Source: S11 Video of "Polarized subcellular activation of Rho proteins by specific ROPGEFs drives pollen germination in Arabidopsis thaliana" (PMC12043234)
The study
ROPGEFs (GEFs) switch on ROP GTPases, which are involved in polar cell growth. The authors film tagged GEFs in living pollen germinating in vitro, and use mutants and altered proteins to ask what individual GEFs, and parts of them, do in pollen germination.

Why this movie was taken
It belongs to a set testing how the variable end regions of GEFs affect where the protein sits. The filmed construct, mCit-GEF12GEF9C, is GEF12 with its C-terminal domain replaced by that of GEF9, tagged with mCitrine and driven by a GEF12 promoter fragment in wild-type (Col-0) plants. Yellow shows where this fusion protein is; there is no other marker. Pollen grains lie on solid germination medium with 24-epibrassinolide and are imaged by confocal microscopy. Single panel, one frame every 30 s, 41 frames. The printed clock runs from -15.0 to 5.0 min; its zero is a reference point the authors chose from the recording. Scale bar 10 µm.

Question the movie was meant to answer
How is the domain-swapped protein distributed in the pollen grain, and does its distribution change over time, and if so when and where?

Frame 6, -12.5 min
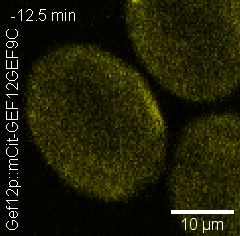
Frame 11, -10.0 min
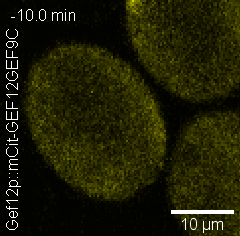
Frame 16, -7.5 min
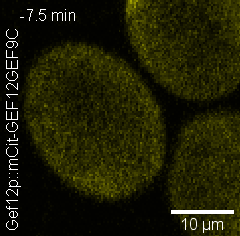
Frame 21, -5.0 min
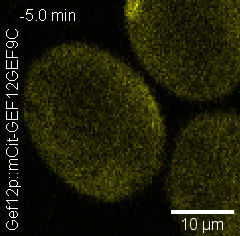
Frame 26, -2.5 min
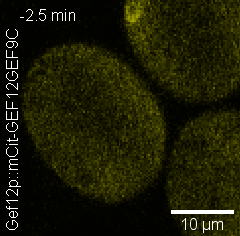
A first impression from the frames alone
Recurrent recruitment episodes on one flank before germination: two strong crescents and a weaker third that coincides with bulging. Seen: the fusion protein builds a crescent that peaks at -12.5 min, is almost gone by -7.5 min, rebuilds from about -7.0 min, peaks at -5.5 min, fades to a haze by -2.5 min, and strengthens a third time at about -1.0 to 0.0 min, when the bulge appears. The gaps between peaks are about 7 min and then 5-6 min. Known: GTPase polarity modules with positive feedback and delayed negative feedback can oscillate, and tip ROP activity can oscillate in growing tubes. Inference: the grain may run repeated polarity attempts before germination, one of which coincides with wall yielding. The background describes no pulsing of a GEF in ungerminated grains. Three peaks in one grain do not establish a rhythm.

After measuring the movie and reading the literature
Polarity patch appears, vanishes and returns before germination
In one pollen grain a tagged growth-switch protein gathered on one side of the cell, faded to background and gathered there again before the tube bulged out, an on-off behaviour that the paper and an earlier study already describe in other grains.

The tests that would settle the mechanism could not be run: there are no z-stacks, no membrane marker and no active-ROP signal in the same grain. The native GEF12 control was not silent either: its cortical ratio drew one broad hump (0.85 to 1.58), though without a focal crescent. And the third recruitment claimed for S11 is not a separate event.

What stands is two recruitment episodes before germination in the S11 grain. Flank signal over the opposite cortex rises from about 1.1 to 1.64 at -12.5 min, falls to 1.01 at -7.5 and returns to about 1.5 at -5.0 to -4.5. Its range is 0.38, against at most 0.14 in 20 overlapping off-flank windows of equal width. A cruder variance test was only just above its controls. Grain area is steady and the neighbour's patch peaks at other times, so global drift is a poor explanation. After the second episode the signal stays at 1.28 or more, creeps up to 1.47 at -1.0 and turns into haze in the bulge.

Counting grains with a GEF8 or GEF9 C-terminus, 3 of 4 show two build-ups before emergence (S11, S10, S1); native GEF9 in S2 shows one. The active-ROP sensor grain in S18 shows one persistent rise.

The first reader missed movement. In S11 both crescents start on the upper flank and slide the same way, about 6.6 um in the first, with a reset between them. This does not generalise: S1 does so partly, and the patches in S10 and S2 stay put.

The paper already reports that GEF8, GEF9 and GEF11 accumulate, disappear and reappear, 'biphasic', with lateral drift. Fig 1B marks two maxima before emergence for GEF8 and GEF11. S6F plots traces for this construct; Fig 3D skips the cycle. S7 shows the active-ROP and calcium traces, calcium rising repeatedly before germination. The nearest outside paper I opened, Vogler 2015 (PMC4404733), describes two ARO1 peaks before germination in half the grains, then accumulation in the bulge. Little is left as new: this chimera can repeat its pre-bulge build-up, with a directional reset in one grain.

I favour a patch that assembles, fades and re-forms (about 0.7) over one rotating out of the optical plane (about 0.2). Feedback oscillation is untested, and two separated peaks cannot show a rhythm.

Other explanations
1. Patch moves through the focal plane with constant total (about 0.2). For: it slides in-plane by about 6.6 um and fades at the far end; single confocal section. Against: it re-forms at the starting side. Needs z-stacks, which do not exist here; not excluded.
2. Focus or laser drift (about 0.03 in S11). Against: steady area, neighbour out of phase, 20 flat off-site windows. For: broad cortical-ratio humps do occur (S4), where drift or cytoplasmic shift was not separated.
3. Cytoplasmic pooling or vacuole exclusion (about 0.05 for peaks 1-2). Against: narrow cortical band. Likely for much of the 'third peak'.
4. Regular oscillator (about 0.1). Against: two separated peaks only; S2 has one; authors find no strict timing.
5. Pulsing created by the swap (about 0.05). Against: native GEF8 (S1, Fig 1B) and GEF11 (Fig 1B) show two maxima. For: native GEF9 in S2, donor of this C-terminus, shows one before emergence.

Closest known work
PMC12043234 (source, opened): biphasic, shifting GEF accumulation. Same behaviour; the text puts phase two at growth start.
PMC4404733 (Vogler 2015, opened), nearest outside paper: ARO1-GFP vesicle peaks 18 and 12 min before germination, 'two knocks on the door', two peaks in 50% of pollen, then accumulation in the bulge. Same sequence with a different protein; no sweep with reset in the passages read. What is left as new: the same two-build-up sequence for this chimera, with a directional reset in one grain.
Abstracts only: PMC6070293 (exploratory Ras1/Cdc42 patches, fission yeast), PMC10569529 (moving, disassembling polarity site, budding yeast), PMC11259211 (Cdc42 oscillation by delayed negative feedback).

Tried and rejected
Focus drift, bleaching, repeated frames and saturation as causes of the two peaks in S11. A discrete third pulse: rejected. Periodicity: not testable with two separated peaks. General repeated sweep: tested by centroid in a check and not supported (1 of 4 clear). Silent native-GEF12 control: tested, and failed by ratio (broad hump), so specificity rests on crescent shape only. First S4 ratio used a poor background and was redone in a check. A check's fixed wedges lose the bulge after -0.5 min and are not used there.

